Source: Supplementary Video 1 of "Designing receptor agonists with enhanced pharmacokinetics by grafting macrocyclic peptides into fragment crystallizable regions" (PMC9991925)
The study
The authors insert the sequence of a macrocyclic peptide that binds the human receptor Met into surface loops of the human IgG1 Fc fragment, and test how the resulting proteins behave, including how they interact with the Met ectodomain.

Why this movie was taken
It shows one of these proteins on its own, Fc(aMD4)B3 (peptide aMD4 inserted in the Fc loop called B3), as a control for movies of the Met ectodomain alone and of the two together. No cells are filmed: the purified protein, made in Expi293F cells, lies on APTES-treated mica in buffer at room temperature and is imaged by high-speed atomic force microscopy in tapping mode. There is no fluorescent marker; colour reports height, from black (low) to white (high). Single panel. The printed clock runs from 0.0 to 25.5 s; many video frames are repeats. Scale bar 20 nm. The paper does not identify the other objects at the edges of the field.

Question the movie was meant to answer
What do single molecules of this protein look like, and does their shape or position change over time?

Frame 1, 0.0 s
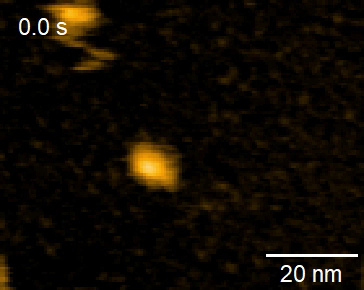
The protein filmed here is an engineered IgG1 Fc. From antibody structures, Fc is a homodimer: two chains, each with a CH2 and a CH3 domain, held together by a tight CH3–CH3 interface and hinge disulfides, with glycans between the more mobile CH2 domains. Grafting aMD4 into loop B3 of each chain should give every dimer two Met-binding loops, so it could in principle engage two receptors. With no Met present, this control asks what the protein looks like alone, and whether it holds its shape and place on the positively charged APTES-mica, which probably retains it electrostatically.

At the start, one isolated particle, presumably a single Fc(aMD4)B3 dimer, lies adsorbed as a compact, slightly elongated body, roughly 14 by 10 nm with one off-centre height peak. That is larger than the 7–8 nm expected of Fc, plausibly because the tip broadens it. Its domains are not separately resolved, and the small peptide loops cannot be picked out. Its smooth outline across successive scan lines suggests it stayed put while being scanned. A second, unidentified object near the upper edge is broken into laterally offset streaks, as expected if it, or a loosely held part, moved during scanning.

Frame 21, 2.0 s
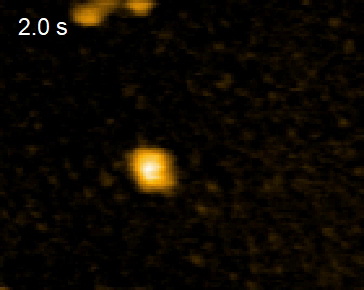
The Fc dimer stays anchored but seems to settle into a slightly different pose. Its centre moves by no more than about 1 nm over these 2 s, yet by 0.5 s its peak stands taller than at the start and remains so in every later scan, while the outline becomes somewhat rounder. A small tilt or roll on the APTES layer would do this, lifting part of the molecule without moving its footprint. A shift of the more mobile CH2 domains is also possible, but the domains are not resolved, and a change in tapping force could likewise alter apparent height. The body stays in one piece, as expected of a dimer held by its CH3 interface.

The unidentified neighbour at the upper edge is less settled: compact at 0.5 s, it shows two lobes with a lower bridge by 2.0 s. It may be a flexible molecule or two touching ones; the field edge cuts it off. Its mobility suggests that the surface holds some particles only loosely.

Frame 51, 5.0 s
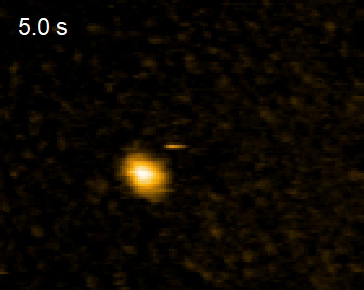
The Fc dimer stays fixed to the surface as one compact body while its looser neighbour leaves. By 5.0 s the Fc image has shifted about 2 nm since the start, but the faint grain of the surface shifts by the same amount in the same direction. Stage drift therefore carries the whole field, and the Fc itself stays within about 1 nm of its spot on the APTES layer. Its edges become ragged around 3.5–4.5 s and its peak briefly stretches, then it regains a single peak. That suggests small rocking or tip-induced jostling between scan lines, with no lasting change of shape or sign of the two chains separating.

The neighbour loses one visible lobe by 3.0 s, appears as a single compact body at 3.5 s, and is gone by 4.0 s. Drift was bringing that edge of the surface into view, so the particle must have desorbed or slid away itself, perhaps pushed by the tip; separation of two touching molecules now seems more plausible, though the field edge prevents certainty. At 5.0 s a streak one scan line thick appears beside the Fc, consistent with a mobile molecule caught for a few milliseconds, or with a brief tip disturbance. It gives no evidence of binding.

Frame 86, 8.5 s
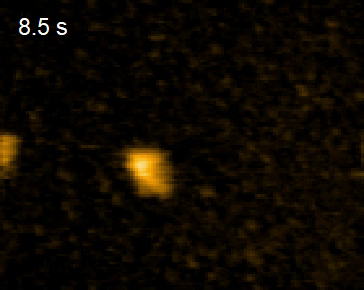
The Fc dimer keeps its place but not a fixed pose. Measured against the surface grain its centre stays within about 1 nm; a sideways step of its image by 8.5 s is shared by the surface, which jumps about 1.5 nm between 7.5 and 8.5 s. Its profile lowers and stretches at 5.5 s, shows a shallow notch on one side at 6.0 s, regains a tall peak by 6.5–7.5 s, and at 8.5 s is lower and obliquely elongated, with the peak near one end. Reversible rocking on the APTES layer probably explains this; flexing of the CH2 domains or varying tip force could contribute. The taller pose I described as settling at 2.0 s is therefore not permanent. Neither the notch nor the elongation can be assigned to particular domains, and the chains do not visibly separate.

Other particles exchange at the surface: one shows at the lower edge at 7.0 s, is gone at 7.5 s, and one is there again, larger and streaked, at 8.0 s only. At the side edge, broken streaks at 7.5 s fade to a trace at 8.0 s and become a more compact body at 8.5 s, but the jump of the field would bring more of a particle into view, so this need not mean firmer adsorption. A one-line streak crosses the Fc at 6.5 s without leaving a partner attached, so it is no evidence of binding.

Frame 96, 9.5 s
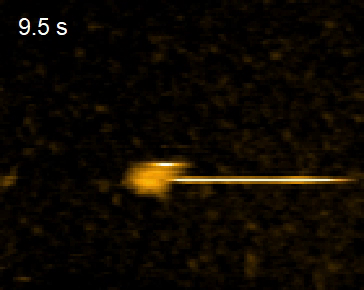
The Fc dimer keeps rocking on the APTES layer and is then disturbed during a scan, without visibly leaving its site. Between 8.5 and 9.0 s its outline becomes rounder and its height peak switches to the opposite end. That fits the body tipping from one side to the other, though flexing CH2 domains could do the same. At 9.5 s one side is cut off abruptly at a tall scan line and bulges sideways, while the opposite edge stays where it was. The dimer probably moved between scan lines, so this truncated shape is no reliable new conformation. Away from the tall lines, however, the body now stands lower than in any earlier scan, so it may be tipping over or losing a part rather than only jittering.

The line running from the Fc to the field edge is far too long and thin to be an unfolded or extended chain. Loss of tip tracking, or a loose molecule dragged by the tip, is more likely, and neither shows binding.

The side-edge particle is gone by 9.0 s although the field barely shifts, so its hold was brief; a faint patch at that edge at 9.5 s cannot be identified with it.

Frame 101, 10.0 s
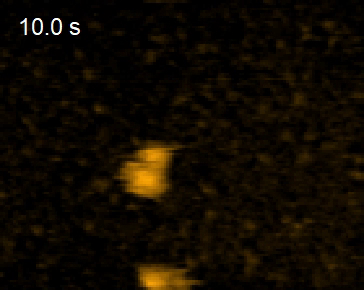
The Fc dimer is still adsorbed at its site after the disturbance at 9.5 s, but it lies lower: its peak is well below that of any scan up to 9.0 s, and the body is about 2 nm longer than it was then. The surface grain around it keeps its usual relief, so a change of height scale is unlikely. Tipping from a raised pose into a flatter one would lower and lengthen it together. A part or a passenger torn from its top when the long line was drawn could also explain the loss of height, and a firmer tip could press it down. The long line itself has vanished and the side that was cut off is filled in again.

The larger part occupies nearly the same spot, while a smaller second lobe projects beyond the former cut edge, joined to it by a slightly lower bridge with a notch on one side. The two lobes might be parts of the dimer seen in a flatter tilt: Fc is horseshoe-shaped, with CH2 domains that do not touch each other and move more than CH3 (PMC6784063). However, the notch begins at a seam along the scan lines, so a shift of the molecule partway through the scan could also produce it, and a small loose particle touching the Fc is a third possibility. One scan cannot decide, and the lobes cannot be assigned to chains or domains.

Another unidentified particle has arrived at the lower edge, its outline ragged.

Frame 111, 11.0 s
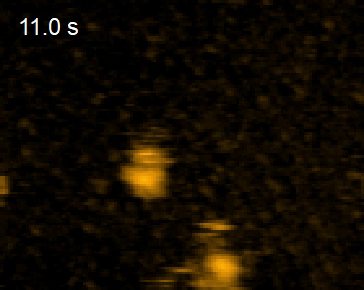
The Fc dimer keeps one end anchored while the other behaves as a mobile part. The second lobe seen at 10.0 s is drawn into a single rounded body by 10.5 s, and by 11.0 s a lower extension is back on that side, broken into streaks that differ from line to line, while the larger lobe remains smooth and in place. This return makes a one-off shift during the 10.0 s scan a less complete explanation. Rocking about a firmer contact with the APTES layer, or swinging of the CH2 end, would both fit; a loose particle touching the Fc is still possible. Because lines are scanned in sequence, the whole dimer could also have jittered only while that end was scanned.

At the lower edge, two low patches at 10.5 s give way to a taller, streaked body displaced sideways, either the same particle sliding or a new arrival. It does not join the Fc. Another particle reaches the side edge.

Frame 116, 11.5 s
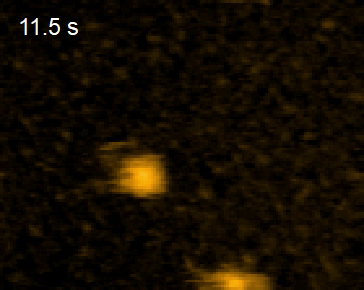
The Fc dimer holds its anchored lobe in place while the extension beside it disappears from its 11.0 s position. By 11.5 s the body is again one compact mass with a single, slightly taller peak. Only low, broken streaks remain, now round an adjacent flank, where the body's edge is also notched and frayed although its opposite edge is smooth.

A mobile end that swung round and partly tucked under or over the anchored part would fit, as would rocking of the whole dimer. Because the outermost streaks are faint and barely connected to the body, a small loose particle skirting the Fc becomes somewhat more plausible than I allowed earlier. That would be transient contact at most, and nothing stays attached as a lobe.

The lower-edge particle has shifted outward and is now cut off by the field edge, its outline still streaked, and the side-edge particle has gone. Both remain less firmly held than the Fc.

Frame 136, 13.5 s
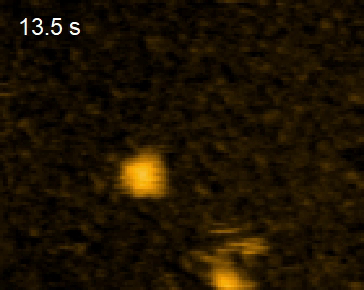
The Fc dimer draws back into one compact body on the same anchor. The faint streaks around its flank are gone by 12.0 s, when the body is longer, with two peaks and a shallow side notch. It frays at 12.5 s, then becomes blunt and single-bodied by 13.0–13.5 s. A mobile end folding back against the anchored part would fit, as would rocking of the whole dimer or departure of a loose particle. The two peaks last only one scan, so they cannot be assigned to chains or domains. The higher peak at 13.5 s is weak evidence for a new pose, because the background rises too.

The lower-edge particle, compact at 12.0 s, shows thin arched streaks beside it at 13.0 s and a broader broken extension by 13.5 s. It may have a held body with a mobile part, or a second loose molecule touching it. It stays clear of the Fc. Another side-edge particle comes and goes.

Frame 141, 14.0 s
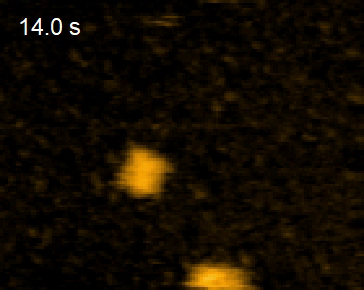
The Fc dimer stays on its anchor but changes pose again, with no lasting gain in height. Its centre barely moves in this 0.5 s, while the blunt body with a central peak becomes angular and flatter on top, with a short bulge on one flank. The tall peak at 13.5 s did not persist, and the background falls along with it, so part of that height was probably a baseline offset. Small rocking on the APTES layer, or a slight shift of CH2 domains, could produce the new corners. The bulge is too small to assign to a domain or the aMD4 loop.

The lower-edge particle loses its broken extension and becomes a broader, smoother body cut off by the field edge. A mobile part may have settled against the held body, or a second molecule may have joined it or left; the broadening mildly favours the first two. It remains separate from the Fc, so these molecules show no lasting association here.

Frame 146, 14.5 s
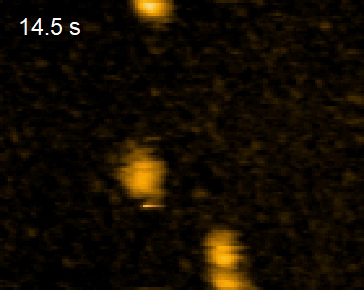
The Fc dimer holds its anchor while its pose shifts slightly again. The angular body of 14.0 s becomes rounder, with its peak nearer the middle; the flank bulge is gone, and one end is lower and frayed. This fits the reversible rocking seen before, or a small CH2 shift. A short, low tail at the opposite end meets a tall streak one scan line thick. That could be a molecule or protruding part caught for milliseconds, or a tip disturbance, and does not show binding.

The lower-edge object now reaches further into the field as two similar-sized lobes joined by a lower bridge. Two touching molecules now seem more likely than I suggested at 14.0 s, but a two-part molecule sliding into view, or one particle moving and being scanned twice, also fits, since its edge is offset between lines. Another tall, compact particle has arrived at the upper edge, where only faint streaks lay before. Neither touches the Fc.

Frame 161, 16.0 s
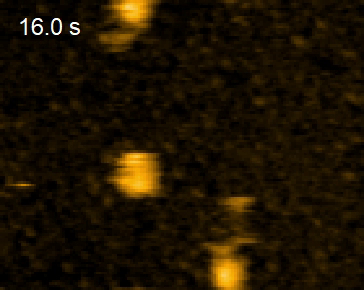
The Fc dimer keeps its anchor and goes on rocking, while the lower-edge pair seems to come apart. The dimer's frayed end fades to a trace by 15.0 s. At 15.5 s the body is smooth, with an off-centre peak about as tall as the one at 9.0 s, the first clear return to that height since the disturbance. By 16.0 s the height is lost again and the body is blunt, with two weak peaks and a ragged flank. The molecule can therefore rise again without having gained or lost a part for good, which favours tilting on the APTES layer or CH2 flexing; a passing particle on top is possible. Relative to the surface its centre moves by no more than about 1 nm.

The lower-edge object keeps two joined lobes through 15.5 s, when streaks appear beside the inner lobe. By 16.0 s the outer lobe is compact and tall, and the inner is replaced by low, broken patches reaching about 15 nm away. That exceeds the length of a folded Fc, favouring two touching molecules, one now loosened, perhaps by the tip; repeated scanning of one moving molecule remains possible.

The upper-edge particle is out of view at 15.0 s; by 16.0 s a tall body with a lower lobe is there, returned or newly arrived.

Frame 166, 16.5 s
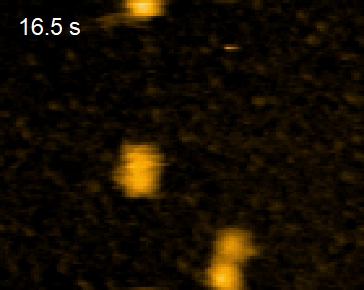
The lower-edge pair rejoins rather than separating. The broken patches that reached far from the outer lobe at 16.0 s have gone, and a smooth, slightly lower inner lobe again sits against it, about 7 nm centre to centre. My reading that the pair was coming apart was therefore premature: the inner part was loose for roughly one scan. A quick return to the same partner mildly favours a flexible link or weak, reversible contact between two molecules, though a loose molecule held nearby by the APTES layer could also settle back. Nothing identifies the link.

The Fc dimer keeps one end in place to a fraction of a nanometre while the other reaches about 1.5 nm further, making the body longer, with a flatter top and less distinct peaks. Rocking or a CH2 shift fits, but movement during scanning could also stretch it, and its two chains are not resolved.

At the upper edge, the lower lobe is reduced to a faint tail as the body shifts sideways, so that particle remains loosely held.

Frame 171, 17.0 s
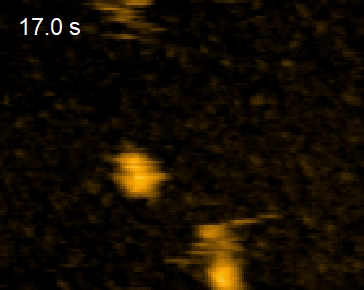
The inner lobe of the lower-edge pair loosens again while its outer partner stays held. The smooth inner lobe of 16.5 s becomes a small body displaced about 5 nm, with offset streaks on both flanks, the furthest about 18 nm from the outer lobe's centre. It probably moved repeatedly while being scanned. A second loosening soon after the 16.0–16.5 s recovery makes the rejoining look temporary. Motion to both sides of a fixed neighbour suits a flexible link or weak, reversible contact, but a loosely adsorbed molecule jostled by the tip could look the same.

The Fc dimer draws back the extension of 16.5 s, leaving only a faint tip, while its opposite end barely moves. Its outline turns angular and its peak lies nearer the steady end, consistent with reversible rocking or CH2 flexing; no domain is resolved.

The upper-edge particle breaks into offset streaks, so its hold on the APTES layer remains weak.

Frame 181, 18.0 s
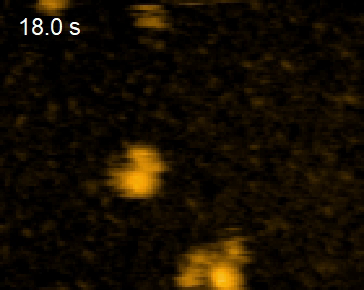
The Fc dimer changes pose without leaving its anchor, becoming smooth and single-bodied at 17.5 s, then two-lobed at 18.0 s. A smaller, slightly lower lobe now sits beside the taller one, with a notch on one flank, while the far end of the taller lobe has hardly moved. Similar notches have come and gone before, so rocking or a swing of the more mobile CH2 end fits. The notch follows the scan lines, however, and could reflect a shift partway through the scan; the lobes cannot be assigned to chains or domains.

In the lower-edge group, the loose part stays mobile round its held partner. It is low and streaked at 17.5 s, with traces 15–19 nm away, then lies close again as low patches beside the tall lobe, about 7 nm from its centre. Continued return favours a flexible link or weak contact, but the patches could be two particles or one scanned in two positions. They do not touch the Fc.

Two short, broken objects at the upper edge replace faint streaks, still loosely held.

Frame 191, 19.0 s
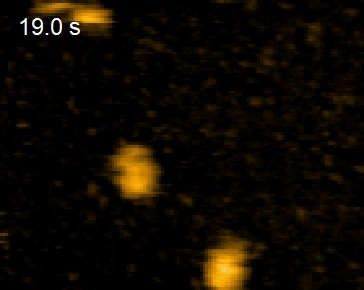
The loose part of the lower-edge group no longer shows separately, leaving one compact body. By 18.5 s both low patches are gone, and the held lobe is smooth, longer, and peaks about 3 nm further into the field. At 19.0 s only a lower shoulder with a faint fringe projects on the inner side. The loose part may have folded against or over its partner, which the extension favours, or it may have desorbed while the remaining molecule shifted. The shoulder hints that something mobile is still there. Losing both patches within one scan mildly favours one moving part over two extra particles, without proving it.

The Fc dimer also draws its 18.0 s lobes into one body. A low, streaked tail on one flank at 18.5 s is gone by 19.0 s, when a shallow notch and bulge appear on that flank. With its base moving only about 1 nm, reversible rocking or CH2 flexing still fits, though a passing loose particle could explain the tail.

The upper-edge objects shift and streak again, still weakly held.

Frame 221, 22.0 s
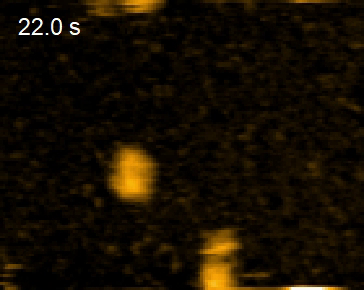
The loose part of the lower-edge group re-emerges, which weakens the earlier idea that it had desorbed. The held body is compact at 19.5–20.0 s, then regains a low inner shoulder at 20.5 s, broken streaks at 21.0 s and a taper at 21.5 s. By 22.0 s a second lobe again sits about 9 nm from it across a lower bridge. This gradual return on the same side favours a tethered or weakly bound part folding against its partner and out again, though a new arrival is possible. The 22.0 s lobe is sheared between scan lines, so it is still moving.

The Fc dimer keeps its footprint and its peak near one end. A notch returns on the same flank at 20.0 and 21.5 s, but the outline is smooth and elongated at 22.0 s. Repeated return suggests a few favoured poses, by rocking or CH2 flexing, with no lasting change.

The upper-edge particle, compact through 20.5 s, shows two lobes by 21.5 s, so such two-part objects recur here, possibly touching molecules.

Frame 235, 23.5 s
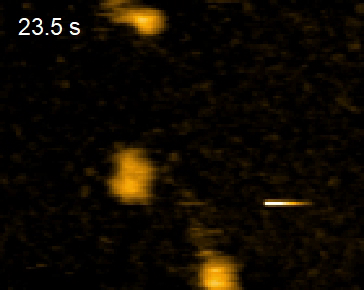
The Fc dimer keeps its anchor while one flank becomes clearly concave. A notch is present at 22.5 s, deepest at 23.0 s, when the body is crescent-shaped, and shallower by 23.5 s, while the opposite flank and the peak near one end hardly move. Its persistence over three scans makes a single jump during scanning less likely and favours a real pose, held for about a second. Fc structures have a gap between the CH2 domains, which this could reflect, but a tilted body would look similar and no domain is resolved.

In the lower-edge group, the loose part first draws in to a shoulder at 22.5 s, then appears at 23.0 s as a low patch about 15 nm from the held body, with streaks between them. By 23.5 s only faint traces remain, so it is moving fast or leaving. A flexible link or weak contact still fits, as does a separate molecule. The isolated one-line streak does not show binding.

The upper-edge particle moves into view as a steady body with a streaked companion, another held-plus-mobile arrangement.

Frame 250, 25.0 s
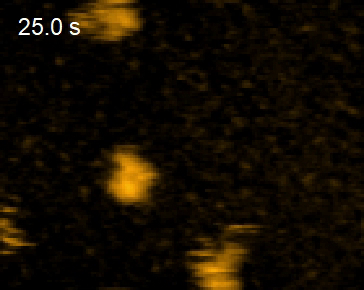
The Fc dimer keeps its one-sided notch and its anchor, so this pose now looks longer-lived than the second or so I gave it. The notch, on the same flank, is clear at 24.0 s, shallower at 24.5 s and visible again at 25.0 s, while the opposite flank bulges and the peak stays near the same end. A favoured tilt on the APTES layer, or a particular CH2 arrangement, would fit. Neither domains nor aMD4 loops are resolved.

The loose part of the lower-edge group did not leave after 23.5 s. It spreads as offset streaks up to about 15 nm from its partner at 24.0 s, draws in to a shoulder at 24.5 s, then streaks out again by 25.0 s. This favours a tether or weak, reversible contact, though a tip-jostled neighbour remains possible. The held body is itself ragged now, so its grip may be slipping.

The upper-edge body and its companion merge into one streaked mass at 25.0 s, and a loosely held particle lingers at the side edge.

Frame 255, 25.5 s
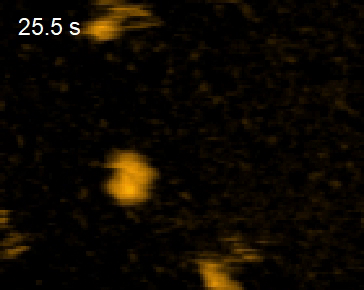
The Fc dimer ends the movie on its original anchor, still in one piece and still holding the notched pose. Since 25.0 s the lobe beyond the notch has become broader and rounder, leaving a narrower indentation on the same flank, while the peak near the other end and the opposite bulge barely move. A small shift of one end, by tilting on the APTES layer or CH2 flexing, would do this. Over 25 s the image of this molecule moves 5–6 nm, but the surface grain moves with it, so relative to the surface its centre stays within about 1 nm. Its pose is not fully reversible: many shapes come and go, yet since 10.0 s it has stood lower than before, apart from one brief rise at 15.5 s. With a single molecule and unresolved domains, the movie cannot separate tilting from internal flexing.

In the lower-edge group, the held body is smoother again but slanted, so the slipping I suspected is not complete. Its loose part now streaks mainly on one side, roughly 10 nm away. The upper-edge mass again separates into a compact body and a streaked companion, still touching or linked. None of these objects joins the Fc.

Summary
Fc is a homodimer, with each chain contributing CH2 and CH3 domains. Grafting puts an aMD4 loop on each chain, potentially allowing two Met contacts. Here one particle, presumably a single Fc(aMD4)B3 dimer, stays adsorbed on APTES-mica for 25.5 s without visibly coming apart. Its image moves 5–6 nm, but the surface grain moves with it, so stage drift explains the motion; relative to the surface its centre stays within about 1 nm. One end is the anchor, its edge holding to about 0.2 nm (standard deviation), while the edge of the opposite end ranges over about 3 nm.

Its behaviour falls into two phases. Up to 9.0 s it is compact and tall. After a disturbed scan at 9.5 s it stands clearly lower to the end, except for one rise at 15.5 s, over a footprint of nearly the same area (about 77 nm²). Two-lobed or notched shapes are common only in this lower phase (10.0, 18.0, 20.0, 21.5 and 22.5–25.5 s). The surface relief is unchanged and neighbours look no lower, so this is not a change of height scale. Tipping from a raised to a flatter pose could cause it; so could flexing of the CH2 domains, loss of a part or passenger, or the tip pressing it down.

Unidentified neighbours come and go. One lower-edge object, two-lobed by 14.5 s, keeps a held body with a loose part that withdraws and returns. None joins the Fc lastingly.

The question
The movie answers partly. Its appearance is clear at low resolution: one compact body, roughly 10–14 nm across including probable tip broadening (0.0, 14.5 s), sometimes with two lobes about 5–7 nm apart (10.0, 18.0, 25.5 s). Its position on the surface does not change measurably beyond about 1 nm. Its shape does: many changes reverse between scans, but the drop in height around 9.5 s mostly persists. The cause is not resolved. Domains and aMD4 loops cannot be seen. Only one molecule stays fully in view, so the movie cannot show how typical it is, nor anything about Met binding.

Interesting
1. The lasting drop in height coincides with the streaked scan at 9.5 s, and a recurring notch on one flank follows it. Perhaps the tip pushed a tilted Fc flat, showing its horseshoe outline with the gap between CH2 domains (Fc is horseshoe-shaped, with CH2 more mobile than CH3, PMC6784063). Confidence in the drop and in the recurring notch is high; in the cause and the domain assignment, low. Test: image many molecules, with unmodified and deglycosylated Fc, at varied tip force, against simulated AFM images of tilted and flat Fc.

2. The lower-edge object pairs a held body with a loose part that repeatedly returns, reaching up to about 18–19 nm away (14.5–25.5 s). It could be weak Fc self-association, a flexible linkage, or a jostled neighbour. In the companion movie of the Met ectodomain alone, a tall head carries a lower, moving tail, so one flexible protein can look similar, but no Met should be present here. Confidence in the motion is moderate; in association, low. Test: analytical ultracentrifugation or mass photometry, comparing unmodified Fc, and AFM at lower density.

3. The Fc stays on one spot while several neighbours leave within seconds, perhaps because orientation or surface charge sets grip. They may also be different species. Confidence is low. Test: measure residence times at different salt concentrations and APTES densities, using repurified protein.

